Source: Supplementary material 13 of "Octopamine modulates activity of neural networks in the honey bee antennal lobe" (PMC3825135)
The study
The authors image calcium in projection neurons, the output neurons of the antennal lobe (first olfactory center), in living, restrained pollen-forager honey bees (Apis mellifera carnica). They ask whether the biogenic amine octopamine affects background activity and odor responses.

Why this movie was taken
It is one of a set showing responses to an odor before treatment, in 1 mM octopamine, in 10 mM octopamine, or after washing. File order and length fit an odor response; which odor (1-nonanol, 1-hexanol or 2-heptanone) and which condition are not certain. Projection neurons of the right antennal lobe were backfilled with Fura2-dextran; the signal is the 340/380 nm fluorescence ratio. Single panel: the separate patches on black are presumably the identified glomeruli, in false color. In the paper's matching figure, red means a calcium increase and dark blue a decrease; the movie has no color key, clock or scale bar. Odor responses were recorded at 5 Hz, with 30 frames before a 2 s odor pulse; movie playback timing is not stated.

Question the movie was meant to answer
Does calcium in each glomerulus change around an odor pulse, and if so where, in which direction and for how long?

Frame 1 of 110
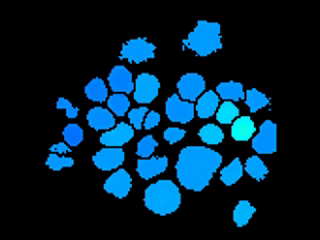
The projection neurons of this antennal lobe appear to be in their background state, before any odor response, with calcium low and similar in most glomeruli but clearly higher in a few. Each patch is presumably one glomerulus, a knot of neuropil where the axons of olfactory receptor neurons, in general those sharing a receptor type, release acetylcholine onto projection neuron dendrites. Local interneurons, many of them inhibitory, link the glomeruli, and the projection neurons carry the result to the mushroom bodies and lateral horn. Depolarization and spiking let calcium into the dendrites, so the Fura2 ratio follows activity indirectly and more slowly than the spikes themselves. Each glomerulus is shown as one nearly uniform value, so its individual neurons cannot be told apart.

Three glomeruli clustered on one flank stand above the rest, one of them strongly, while one on the opposite flank is the lowest. Projection neurons in bees are known to fire without odor, so this unevenness is probably spontaneous activity, though one frame cannot exclude baseline offset or noise. The coming odor pulse will test which glomeruli are excited, which are inhibited and for how long; octopamine might change that balance, but the treatment here is unknown.

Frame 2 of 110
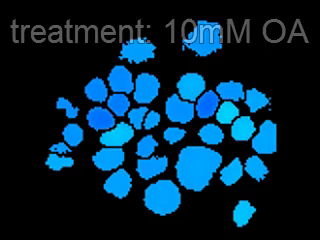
The projection neurons are still in their unstimulated state, and calcium in individual glomeruli drifts up and down separately rather than rising together. The caption resolves the earlier uncertainty about treatment: this antennal lobe is in 10 mM octopamine, although the caption's appearance need not mark the moment the drug arrived. Of the three raised glomeruli, the strongest has fallen and another is back near the common level, while a neighbour has dropped among the lowest. On the opposite flank, the lowest glomerulus has recovered, the one nearby has dipped, and an elongated one has risen.

Such quick reversals argue against a fixed baseline offset for these glomeruli, leaving spontaneous activity or measurement noise, which two frames cannot separate. No lobe-wide shift accompanies them. In other work, the bee octopamine receptor AmOA1 was found mainly on GABAergic, inhibitory neurons here, so octopamine could act on projection neurons indirectly, but this interval shows no drug effect without a pre-treatment comparison.

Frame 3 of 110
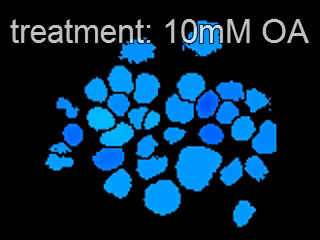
The projection neurons remain in their background state: calcium rises in some glomeruli while it falls in their neighbours, with no common shift that would suggest an odor response. The glomerulus that had dipped on one flank has rebounded to among the highest, beside the elongated one that stays raised, while two others bordering this pair have dropped. On the opposite flank, the last two raised members of the original cluster have returned toward or slightly below the common level. Their low neighbour stays low, and another nearby has fallen.

The two glomeruli that hold their level hint at slow spontaneous calcium changes, since calcium clearance and dye binding smooth out brief firing. The abrupt reversals fit less easily and probably include measurement noise, although unknown playback timing prevents a firm test. Opposite changes in neighbours could reflect lateral inhibition, but independent fluctuations would look the same. Octopamine's contribution remains unresolved.

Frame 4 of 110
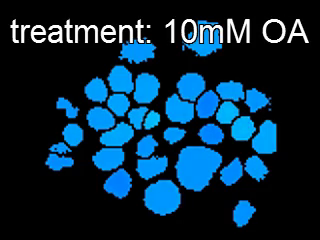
The projection neurons are still in background activity, and most glomeruli that stood out have drifted back toward the common calcium level. On one flank, the rebounded glomerulus has lost its rise, its elongated partner has eased but remains slightly raised, and the two low glomeruli beside them have recovered, while another below has dipped. On the opposite flank, two adjacent glomeruli have risen, with a slighter rise at the edge, and their low neighbours have partly recovered instead of falling further.

That shared upward movement gives no support to lateral inhibition as the explanation there, though it does not rule it out elsewhere. Adjacent glomeruli rising together could reflect shared input, spontaneous bursts or light scattered between them. The changes are no larger than the earlier fluctuations, and most glomeruli barely move, so this is probably baseline variability rather than an odor response.

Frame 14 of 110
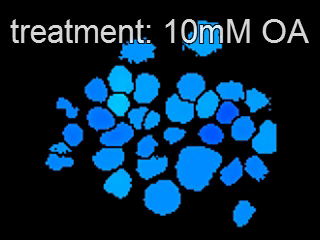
The projection neurons remain in background activity, and it is concentrated in a subset of glomeruli. On the flank with the originally raised cluster, four neighbours dip together. One of them then jumps to a high calcium level, holds it briefly and subsides, while an adjacent glomerulus rises and falls repeatedly and ends among the lowest. On the opposite flank, the elongated glomerulus and two others nearby flare briefly. Now two adjoining glomeruli there are raised while several around them are low.

The fast rise and slower decline of that one glomerulus resemble a calcium transient after a spontaneous burst. Meanwhile the largest glomerulus and several small ones stay almost steady, so measurement noise from small area alone is a poor explanation, though uneven dye loading could contribute. Neighbours sometimes move together and sometimes oppositely, which suggests shifting receptor and interneuron input rather than fixed lateral inhibition. Nothing is sustained across the lobe, so no odor response is evident, and octopamine's role remains untested.

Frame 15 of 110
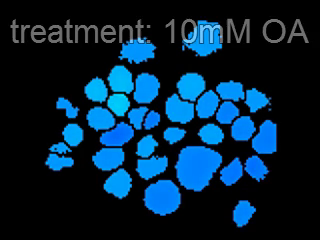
The projection neurons are still in background activity, with glomeruli moving in different directions. On the flank with the persistently raised pair, a low neighbour climbs to join them, and two others nearby recover, one to slightly above the common level. The elongated glomerulus beside them stays low. The pair holding its calcium is compatible with ongoing spontaneous firing and slow clearance. The new riser could share input with it, but one frame-to-frame jump could equally be noise.

On the opposite flank, the lowest glomerulus returns to about the common level and its low neighbour partly recovers, while two near the edge decline. A dip that brief gives little support for sustained inhibition. The largest glomerulus and a big one beside it ease down slightly, so they are less steady than I suggested, though their shifts remain smaller than those of many others. The mixed directions give no sign of an odor response, and octopamine's effect cannot be judged.

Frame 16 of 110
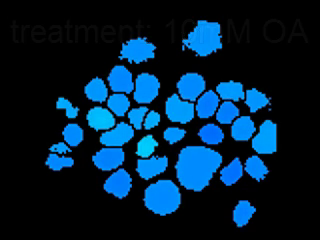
The projection neurons stay in background activity, but the glomeruli carrying the highest calcium have changed. The raised pair and the neighbour that had just joined it all fall back to about the common level, while the glomerulus beside them climbs, and another farther toward the lobe's middle becomes the highest. The low elongated glomerulus recovers as two glomeruli below it dip.

The three falling together is compatible with a shared loss of input or shared inhibition, but they rose at different times, so coincidence or noise remains possible. Their fall within one frame weakens my suggestion that slow calcium clearance was holding the pair up, unless playback skips time.

On the opposite flank, one glomerulus drops to the lowest level while two at the edge rise. The largest glomerulus recovers slightly, so its earlier decline was not a lasting trend. Without a coordinated or sustained change, there is still no evident odor response, and octopamine's effect stays untested.

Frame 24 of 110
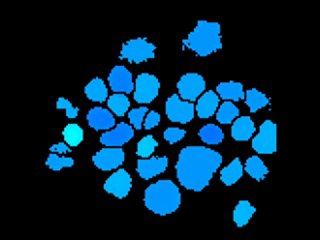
The projection neurons remain in background activity, but some glomeruli now hold a rise or fall in calcium over several frames. One on the flank opposite the originally raised cluster drops low, then jumps to the highest level in the lobe and stays there for the last two frames, while the glomerulus beside it falls after a short rise. The one toward the lobe's middle loses its earlier rise, stays lower for several frames, then recovers.

On the flank of the original cluster, the lowest glomerulus jumps above the common level, stays raised for seven frames, then drops back abruptly. Its neighbour peaks briefly beside it and declines within a frame or so.

The longer episodes favour spontaneous firing bouts over purely frame-by-frame noise, though the abrupt drops probably still include noise. Because most of these glomeruli peak at different times while the largest barely changes, a shared odor drive is unlikely. This looks like the baseline against which an odor response must be judged; octopamine's effect on it remains unknown.

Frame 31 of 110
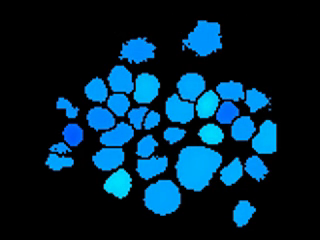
The projection neurons are still in background activity, although a few glomeruli now hold larger calcium changes for several frames. The glomerulus that was highest declines gradually, then drops to the lowest level and stays there, as if its spontaneous firing bout ended and was followed by inhibition or a pause in receptor input. On the opposite flank, the lowest glomerulus recovers, climbs over several frames and holds a high level. A near neighbour joins it, while a glomerulus bordering that neighbour falls after a modest rise. This pattern is compatible with lateral inhibition, but independent bouts would also produce it. Below the first flank, another glomerulus swings from very low to high within a few frames.

The largest glomerulus rises only slightly, and most others stay near the common level. Frame 31 repeats frame 30, so its unchanged calcium says nothing about stability, and the movie has so far shown 30 distinct frames, the number recorded before the pulse. If movie frames match recorded frames, all these rises precede the odor and are spontaneous. Whether they persist or spread will help decide.

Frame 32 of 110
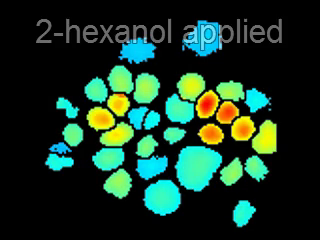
The projection neurons now respond to odor: calcium rises in essentially every glomerulus within one frame, far beyond the background swings. The caption names the odor 2-hexanol, although the background lists 1-hexanol. Odor-activated receptor neurons probably release acetylcholine onto projection neurons, whose depolarization and firing admit calcium.

The response is broad but graded. It is strongest in four neighbouring glomeruli on one flank, the three raised at the start of the movie and the one bordering them, then in three adjoining glomeruli on the opposite flank. The outlying pair and a few central glomeruli rise little, perhaps partly through scattered light. The glomerulus that had just been lowest on the strong flank becomes one of the two highest in the lobe, so its earlier dip did not prevent excitation. No glomerulus falls below its earlier level, though inhibition could still be limiting the weak ones.

I first called each glomerulus nearly uniform, but several now peak at their centres, which may reflect dendrite distribution or spatial smoothing. Octopamine's effect still needs a pre-treatment comparison.

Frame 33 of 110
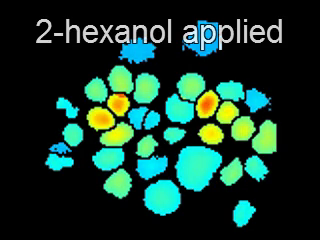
The projection neurons are still responding to the odor, but the response now splits by region. Calcium falls across most of the strongly activated flank, while the other flank holds. The peak glomerulus declines modestly and stays among the highest in the lobe, whereas its adjacent partner and the next one along fall further, so even co-activated neighbours decay differently. On the opposite flank, the three most active glomeruli barely change and one near them rises slightly.

If movie frames match the 5 Hz recording, the odor is still present. The early decline would then reflect receptor neuron adaptation or inhibition by GABAergic interneurons recruited just after the first excitation, rather than odor removal. Because the decline is regional, inhibition that is uneven across the lobe is plausible, but slight tissue movement or noise is possible after one frame. The weak edge glomerulus fades with its strong neighbours, compatible with either shared inhibition or scattered light.

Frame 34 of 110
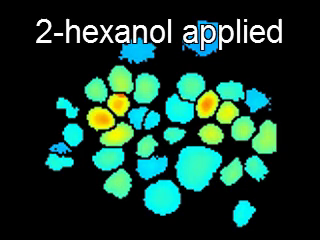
The projection neurons are still excited by the odor, but calcium keeps falling on the strongly activated flank while the three most active glomeruli on the other flank hold almost steady. A second step in the same direction makes noise a poorer explanation for the regional decline. The peak glomerulus eases again, and the active one just below it falls further. Their neighbours decline more mildly, and everything there remains clearly excited.

Falling calcium means that clearance now exceeds entry, so firing has probably slowed there, while the steady glomeruli are probably still driven hard enough to balance clearance. Inhibitory interneurons could produce this contrast, but receptor types that adapt at different rates would too. The weak edge glomerulus now holds as its strong neighbours fall, which weakens my suggestion that it follows them through scattered light or shared inhibition. If frames match the 5 Hz recording, this decline occurs during the odor pulse. Octopamine's contribution cannot be separated here.

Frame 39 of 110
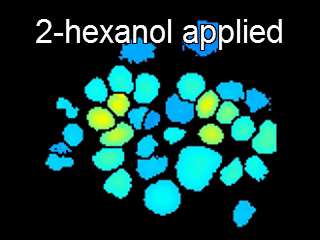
The projection neurons' odor response is now decaying across most of the lobe, at different rates. The three most active glomeruli opposite the early-fading flank hold for about three more frames, then step down. They still keep roughly three quarters or more of their onset rise, against a little over half for the peak glomerulus and about a quarter to two fifths for two of its partners. The flanks therefore differ in how deeply they fade as well as in when, although excitation on the late-fading side is not lasting.

A large glomerulus bordering the peak one falls steadily to among the lowest, as do some central ones, while an active glomerulus just below the peak barely falls. Such different decay among close neighbours argues against tissue movement or a uniform drift. It fits uneven inhibition by GABAergic interneurons, although receptor adaptation or faster calcium clearance could also contribute.

The strongest glomeruli remain well above the rest, so the odor still recruits much the same set, but the balance has shifted toward the late-fading flank. If frames match the 5 Hz recording, the odor is still on, making this decay during stimulation rather than recovery after it. Whether octopamine shapes it remains unknown.

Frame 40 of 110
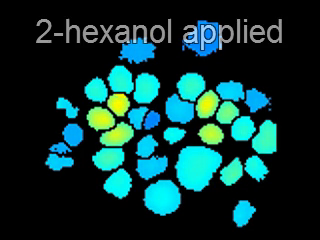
The projection neurons' odor response has levelled off for the moment. The strongest glomeruli on both flanks keep nearly the same calcium as in the previous frame, so calcium entry there still roughly balances clearance. The large glomerulus bordering the peak one, which had sunk to among the lowest, regains a little. A small central glomerulus and one at the edge of the opposite flank slip. These shifts are no larger than the earlier background swings, so they are not evidence of new inhibition or of release from it.

The odor caption begins to fade in the ninth frame since it appeared with the calcium jump, close to the ten frames expected for a 2 s pulse at 5 Hz. This supports the frame-for-frame match I had assumed, and with it the conclusion that the earlier decay occurred during stimulation. If the odor is now ending, receptor input has probably not yet fallen enough to show in the calcium, given lingering odor and slow clearance.

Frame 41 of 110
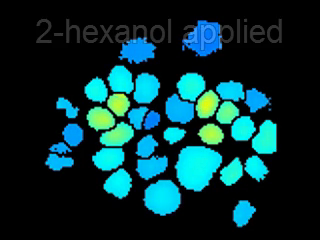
The projection neurons' odor response is decaying again after its one-frame pause, mildly in many glomeruli but steeply on the late-fading flank. The three most active glomeruli there lose calcium together, in their largest single step since the odor began, and several moderate ones on both flanks ease down too. The peak glomerulus opposite them and the active one just below it hold almost steady. The large glomerulus bordering the peak one gives back part of what it had regained.

With the odor caption almost gone, so many glomeruli declining together suggests that receptor drive is starting to fall, although continued adaptation could look the same after one frame. The steady pair on the flank that faded first probably still receives enough input to balance clearance, perhaps from slowly adapting receptors. No second burst marks the odor's end, and the strongest glomeruli remain clearly excited.

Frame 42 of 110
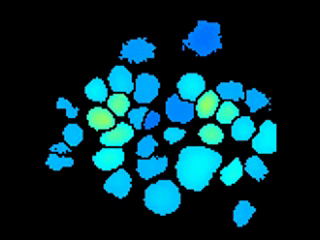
The projection neurons' odor response is now decaying on both flanks together, as the odor caption disappears. The peak glomerulus and the active one below it, steady one frame ago, both lose calcium, so my suggestion that slowly adapting receptors were sustaining them loses support. On the late-fading flank, one of the three most active glomeruli drops clearly, the elongated one drops less and the third barely falls. Several moderately active glomeruli also decline, and the large one bordering the peak sinks further.

A second, more widespread decline as the pulse ends fits falling receptor drive, with calcium clearance outpacing the remaining entry. Uneven rates probably reflect differences in lingering input, local inhibition or clearance. A small glomerulus at the edge rises slightly, but no more than its background swings, so it does not show an off-response. The six strongest glomeruli still stand out, so the odor's pattern outlasts the caption, as slow calcium decay alone could explain.

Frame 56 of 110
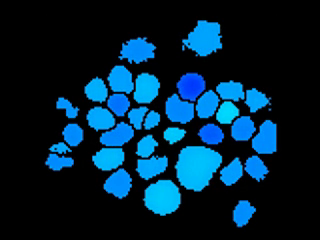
The projection neurons' odor response ends in most glomeruli within about 12 frames of the odor caption disappearing, and two glomeruli sink below their neighbours. If frames match the 5 Hz recording, that is roughly 2.4 s. The active glomerulus just below the peak one collapses within about five frames, while the peak and the strongest glomerulus on the opposite flank stay raised for about nine and then return to the common level. The largest glomerulus and the big one beside it fade slowly and are still slightly above their steady pre-odor calcium. One shared rate of calcium clearance cannot explain this, so lingering receptor input or inhibition probably differs between glomeruli.

The glomerulus just above the peak falls steadily to the lowest level in the lobe and stays there, and the one below the peak also remains low. Such lasting drops after excitation fit post-odor inhibition, or a pause in firing while calcium pumps restore the dendrites. In other bee recordings, some projection neuron responses are likewise followed by inhibition after the odor [PMC11377060]. Background dips were sometimes comparable, so later frames must show whether these persist. Small rises elsewhere look like resumed background activity.

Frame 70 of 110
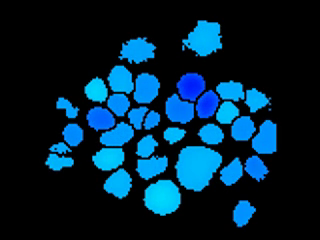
The projection neurons of two adjoining glomeruli, the peak responder and the one just above it, now sit in a sustained calcium low, while most of the lobe is back to background activity. The upper glomerulus has stayed among the lowest throughout. The peak one drops to join it within two or three frames and remains there, for over 2 s if frames match the 5 Hz recording.

This outlasts every pre-odor dip to a similar level, so it is probably a real after-effect: spontaneous firing suppressed by slow GABAergic inhibition, by quiet receptor neurons after odor, or by the projection neurons' own after-hyperpolarization. Their different onsets suggest that each follows its own excitation rather than one shared switch. The three strongest responders on the opposite flank also average slightly below their pre-odor level, so a weaker version may reach them.

The glomerulus below the peak responder first sinks further, briefly to the lowest level in the lobe, which completes a low of about 2 s. It then recovers, dips sharply again and returns to the common level. A small central glomerulus flares twice, resembling pre-odor fluctuations. Octopamine's role remains unresolved.

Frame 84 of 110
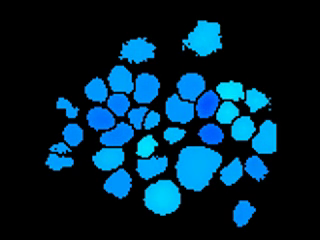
The projection neurons of the two post-odor low glomeruli now recover separately, while most of the lobe fluctuates much as before the odor. The upper one, which sank first, climbs most of the way back almost at once, slips twice and then settles near the common calcium level. The peak responder beside it stays the lowest in the lobe through most of the interval and partly rises at the end. If frames match the 5 Hz recording, its low has lasted about 5.5 s, which strengthens the case for a real after-effect. The three strongest responders on the opposite flank still average a little below their pre-odor level.

Suppression therefore probably differs from glomerulus to glomerulus, through local GABAergic input, quiet receptor neurons or the projection neurons' own after-hyperpolarization. Equal, lobe-wide inhibition is unlikely, because several neighbours on the outer side of the peak responder rise and remain mostly raised. They rise well after it fell, so their activity cannot have started its low, though it might help prolong it.

A glomerulus just below the peak responder rises, then sinks, and a small central one flares, both compatible with spontaneous activity. Octopamine's contribution remains untested.

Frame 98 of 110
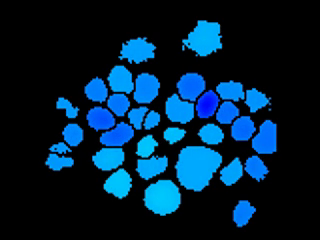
The projection neurons of the peak responder have not recovered. After its partial rise, calcium there sinks again, lifts briefly midway and ends at the lowest level in the lobe. If frames match the 5 Hz recording, this low has lasted over 8 s, which is long for a simple after-hyperpolarization. Slow GABAergic inhibition, quiet receptor input or baseline drift in this glomerulus are more likely.

The glomerulus just above it slips back to mildly low, but stays clearly higher than the peak responder and follows its rises and falls only loosely, so recovery there is partial and shared inhibition is not established. The glomerulus below jumps from low to mostly raised, with one sharp dip, so strong suppression remains local. The outer neighbours stay raised for much of the interval and fall to or below the common level only in its last frames, as the peak responder deepens, which weakens my idea that they prolong its low.

On the opposite flank, the elongated glomerulus deepens a low that began soon after the odor response ended, and its strongly responding neighbours also stay slightly below their pre-odor level. A weak after-effect of the odor on that flank is therefore possible, though slow baseline drift could look the same. Elsewhere background fluctuations continue.

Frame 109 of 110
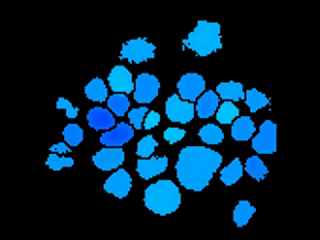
The projection neurons of the peak responder finally climb out of their long calcium low. The rise is irregular, with relapses spread over about ten frames, and ends close to the common level, so one more relapse cannot be excluded. If frames match the 5 Hz recording, the low lasted roughly 10 s. Such a faltering recovery fits waning GABAergic inhibition or receptor neurons returning to their resting firing, with spontaneous activity on top. A steady baseline drift in one direction is less likely, though a slow spontaneous swing remains possible. The glomerulus just above is largely recovered while the peak responder is still deeply low, so scattered light cannot explain their pairing well.

The glomerulus below the peak responder rises and drops repeatedly, like background activity. On the opposite flank, the elongated glomerulus recovers briefly more than once, then falls with its neighbour to the lowest levels in the lobe. Both responded strongly to the odor and have mostly stayed below their pre-odor level since, so this may be a weaker after-effect. The odor's excitation has not returned anywhere. Without a pre-treatment recording, octopamine's contribution to the response or its aftermath stays unknown.

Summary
In each glomerulus, receptor neurons excite projection neurons and local interneurons shape the result. The Fura2 ratio follows the resulting calcium. Times assume one movie frame per 5 Hz recorded frame, which the ten-frame odor caption supports; frame 31 only repeats frame 30.

Until frame 31 (0–6 s), under 10 mM octopamine, glomeruli rise and fall separately. At frame 32 (about 6 s) calcium jumps almost everywhere, most strongly in four glomeruli of one flank, including the three raised at the start, then in three on the opposite flank. The first flank fades earlier and further, while the odor is still on. Both decline together as the caption disappears (frame 42, about 8 s), and most excitation is over by frame 56 (11 s).

The peak responder then stays low for roughly 10 s (frames 57–105) and is near the common level at frame 109. The glomerulus just above it is deeply low for about 4 s. Uneven receptor adaptation and GABAergic inhibition probably shape the decay and aftermath.

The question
The movie answers it clearly for excitation and partly for inhibition. Calcium rises across nearly the whole lobe, strongly in about eight glomeruli on the two flanks and weakly in the outlying pair and some central ones. The rise fades at different rates, from within the pulse to roughly 2–3 s after it, about 3–5 s in all, with a slight remainder in the two largest glomeruli. No glomerulus shows inhibition at onset. In the 1 mM octopamine movie with the same odor, the glomerulus above the peak responder clearly falls at onset, so such inhibition would be visible. Lasting decreases come after the odor, deepest in the peak responder and the one above it and slight in the strong responders opposite.

The caption says 2-hexanol here and in the matching movies, although 1-hexanol is listed. In the untreated 2-hexanol movie, broad excitation also occurs, but the flank opposite this peak responder leads. Washout shows both flanks strong. The balance between flanks thus changes between recordings, but single trials with unkeyed, apparently differing color scales cannot assign this to octopamine.

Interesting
First, the peak responder and the glomerulus above it go low for seconds after the odor. Both also go low after 2-hexanol in the untreated movie, to its end, so octopamine is not needed; the low does not recur clearly in the 1 mM or wash movies. A partner that responded equally strongly at onset does not go low, which argues against an after-effect set by excitation strength alone. Slow GABAergic inhibition or silenced receptor neurons are possible, and bee projection neurons are known to show post-odor inhibition [PMC11377060]. I am fairly sure the low is real and moderately sure the odor caused it. Repeated odor and blank trials, with GABA-B blockers and receptor neuron recording, would test this.

Second, the large glomerulus bordering the peak responder falls to about background level during the odor while the peak stays high (frames 33–42). This fits lateral inhibition sharpening the pattern, but faster receptor adaptation is equally possible. Picrotoxin combined with receptor-side calcium imaging could separate them. My confidence in the mechanism is low to moderate.

Third, glomeruli with larger background swings before the odor respond more strongly to it (rank correlation about 0.8 here, 0.4–0.5 in the three matching 2-hexanol movies). Input gain may set both, though uneven dye loading could mimic this. I am moderately confident in the link and not in its cause. Comparing many bees and odors, and removing antennal input, would test it.

